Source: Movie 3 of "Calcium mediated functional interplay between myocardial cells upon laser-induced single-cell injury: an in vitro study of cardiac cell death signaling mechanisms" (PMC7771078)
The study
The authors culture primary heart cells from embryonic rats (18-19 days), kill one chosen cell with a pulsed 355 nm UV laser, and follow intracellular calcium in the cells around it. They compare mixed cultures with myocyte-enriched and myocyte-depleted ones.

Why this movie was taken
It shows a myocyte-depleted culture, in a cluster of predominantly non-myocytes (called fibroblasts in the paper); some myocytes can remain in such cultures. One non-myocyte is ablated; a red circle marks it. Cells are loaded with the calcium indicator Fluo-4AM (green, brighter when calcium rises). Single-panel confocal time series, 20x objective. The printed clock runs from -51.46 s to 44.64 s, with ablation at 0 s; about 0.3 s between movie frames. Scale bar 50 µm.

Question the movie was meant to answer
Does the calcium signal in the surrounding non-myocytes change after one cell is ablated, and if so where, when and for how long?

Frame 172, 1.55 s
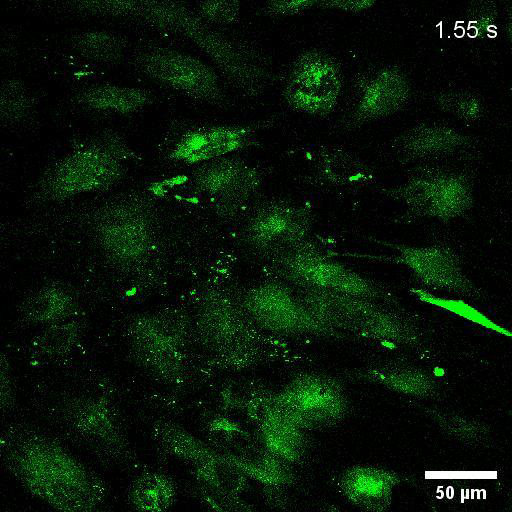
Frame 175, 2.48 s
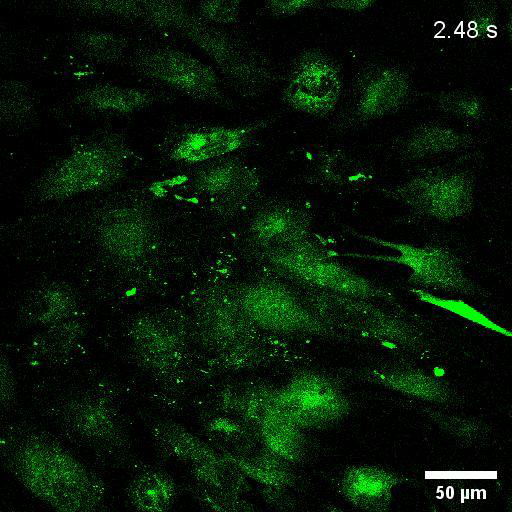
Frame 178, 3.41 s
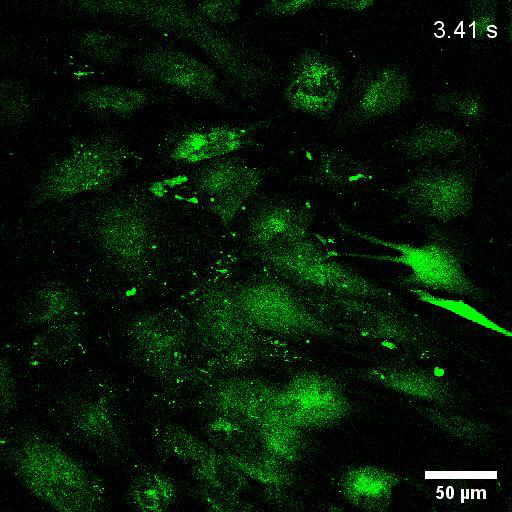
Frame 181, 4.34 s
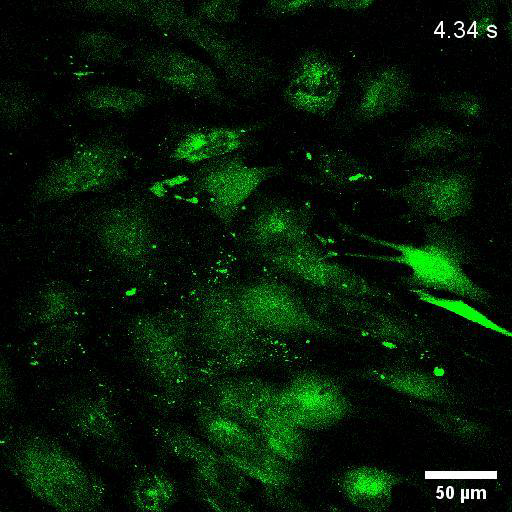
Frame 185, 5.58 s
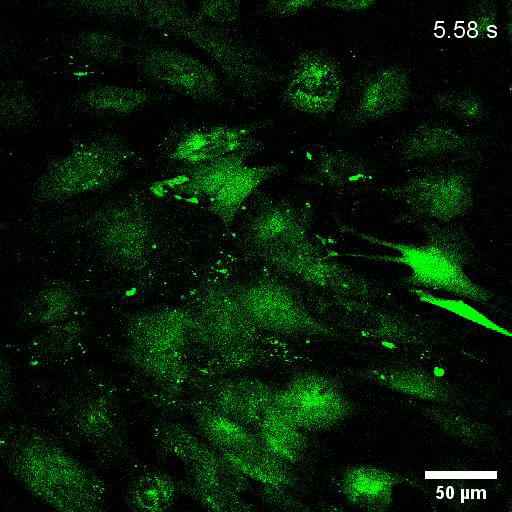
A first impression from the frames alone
Distance squared over onset time stays roughly constant and does not fall with distance. Seen in the notes' measurements: onsets are about 60 µm at 2.2 s, 120 µm at 3.5-6.5 s, 140 µm at 5.6 s, 160 µm at 7-8.4 s, 225 µm at about 10 s and 200 µm at about 12 s. Calculated from these, distance squared over time is about 1,600-5,100 µm²/s, and the highest value comes from the far lower-left cell. Established: a threshold contour from one instantaneous burst should fall behind simple square-root scaling, then stop and retreat as the burst dilutes. Inference: no such lag is visible out to 225 µm. That suggests prolonged release from the wounded cell, some regenerative release by responders, or a threshold far below the source concentration.

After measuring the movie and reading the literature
Wound calcium wave slows like diffusion
In the two ablation movies that could be timed, calcium responses in non-muscle heart cells arrived ever more slowly with distance, with distance squared over arrival time roughly constant beyond about 80 µm, as a diffusing chemical would give; what carries the signal was not tested.

The mechanism is untested: no blocker, flow or gap-junction experiment exists in these files. What can be tested is timing, in two ablations.

When one cell is lysed, surrounding cells light up in order of distance. The first reader said that distance squared over arrival time stays roughly constant. Beyond about 80 µm that holds. In the main movie, 17 of 33 candidate spots passed fixed criteria (38-249 µm); the ratio is about 3,100-4,200 µm²/s with no trend, while simple speed falls. Only four of these lie beyond 180 µm, and three excluded weak far spots were later than the law predicts. Nearer cells give a lower ratio, which half a second of cell latency would explain.

Movie 2, an independent ablation of a myocyte in a field twice as wide, repeats this: 47 merged regions out to 399 µm, with ratios near 6,400-8,500 beyond 80 µm. Six regions closer than that give about 15,600, so the ratio falls at first, though 0.93 s frames make it unreliable. Constant speed fits worse by 7.6 and 15.5 AIC units, and simulated constant-speed data were recognised in 94 and 90 of 100 runs.

This conflicts with the source paper, which reports about 20 µm/s not decreasing with distance and suggests membrane-potential-dependent spread. It divides ring radius by time to peak. Repeating that gives near-flat values to 160 µm in this movie, while half-rise times of the same rings show slowing. I re-measured single movies, not its N=7 average.

The simplest reading, inferred at about 70%, is a messenger, perhaps ATP, diffusing through the medium. Cells across apparent gaps respond in turn, and the authors saw no Cx43 between fibroblasts.

The first reader's step from a flat ratio to prolonged or regenerative release is only partly supported. Fits prefer release over seconds to a single burst, but modestly, and simulated bursts produce trends that include both observed ones. Fitted bursts would stop at or outside the field edge, so missing retreat says little; in Movie 2 responses do thin beyond 340 µm. A low threshold, the reader's third option, suffices for the main movie; Movie 2 is borderline. A strong relay is unlikely because it should reach constant speed; weak bystander release remains possible.

Slowing, ATP-diffusion-like waves after single-cell injury are already described in endothelium, and passive ATP flow in astrocytes. New here are the cardiac case and the challenge to this paper's inference. Decisive tests: apyrase or P2 block, superfusion, and onset timing in several wide fields.

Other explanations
1. Constant-speed wave (the paper's membrane-potential proposal). For: near-flat r/tpeak; main-movie exponent CI reaches 1.02. Against: fits and simulations above. About 8%.
2. Strong relay by responders. For: reach to about 400 µm. Against: a sustained relay should settle to constant speed, including cells on a plane under thick medium (PMC7781602); not seen. About 9%. Weak or decaying bystander release is not excluded, about 25% as a contribution within the diffusion account.
3. Burst versus release over seconds: both passive diffusion; release over seconds favoured about 55:45, weakly.
4. Dose-dependent latency, with far cells reacting late. For: slower far rises (t10 13.0, t50 16.3 s at 205 µm). Against: scaling holds at 10% rise. Probably contributes; the ratio is therefore not a measured diffusion coefficient.
5. Jet or finite source size at ablation. For: Movie 2 ROIs at 75-93 µm reach 25% within 0.2-0.4 s. Could explain the early excess, not the later law; limited by the frame interval.
6. Gap-junction IP3 diffusion. Gives r² scaling too. Against: dark gaps, no fibroblast Cx43; other connexins untested. About 10%.
7. Artefact of clock, bleaching or ROI choice: result similar at 10, 25 and 50% rise with free offset. About 3%.

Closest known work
Nearest: PMC13738708 (opened; only abstract and significance statement available): single-cell laser injury of endothelium; front spreads fast, slows, ends at 197 µm; beyond the first ring needs extracellular ATP and purinergic receptors; kinematics consistent with ATP diffusion. Same: injury and slowing front. Differs: endothelium, pharmacology done, fixed end. Left as new: the same kinematics in cardiac non-myocytes in two movies, and the conflict with this paper's constant-speed reading.
PMC5640625 (opened): stimulated astrocytes; distal wave by passive, probably continuous ATP flow, no regeneration. Same idea as prolonged release; differs in cell type, stimulus and a gap-junction proximal zone.
PMC4686426 (opened): ATP from wounded epithelial cells and Ca2+/ERK gradients; no onset scaling in passages read.
PMC7781602 (opened): relay theory, used against rival 2.
PMC2857883 (opened; only the abstract was returned): bystander ATP release, the relay alternative.

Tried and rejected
First burst fits at large tm used too coarse a time grid; redone on a log grid. Main-movie local speeds beyond 120 µm were unusable (negative or unbounded, n=4-5). Movie 2 local speeds (45, 13, 11 µm/s) have overlapping intervals (17 to unbounded, 6-42, 6-22), so the trend test and fits carry the claim. Responding area by distance: 44-69% in the main movie without a clear edge; in Movie 2 it drops to 43% at 340-380 and 13% at 380-420 µm. That could be an outer limit, or poor sampling at the corners; a fixed radius is therefore not excluded. Cell-level time to peak does not separate r² from constant speed in the main movie (AIC 24.9 and 26.0). Movie 1 onsets not attempted; Movies 4 and 5 (myocyte clusters) not opened.

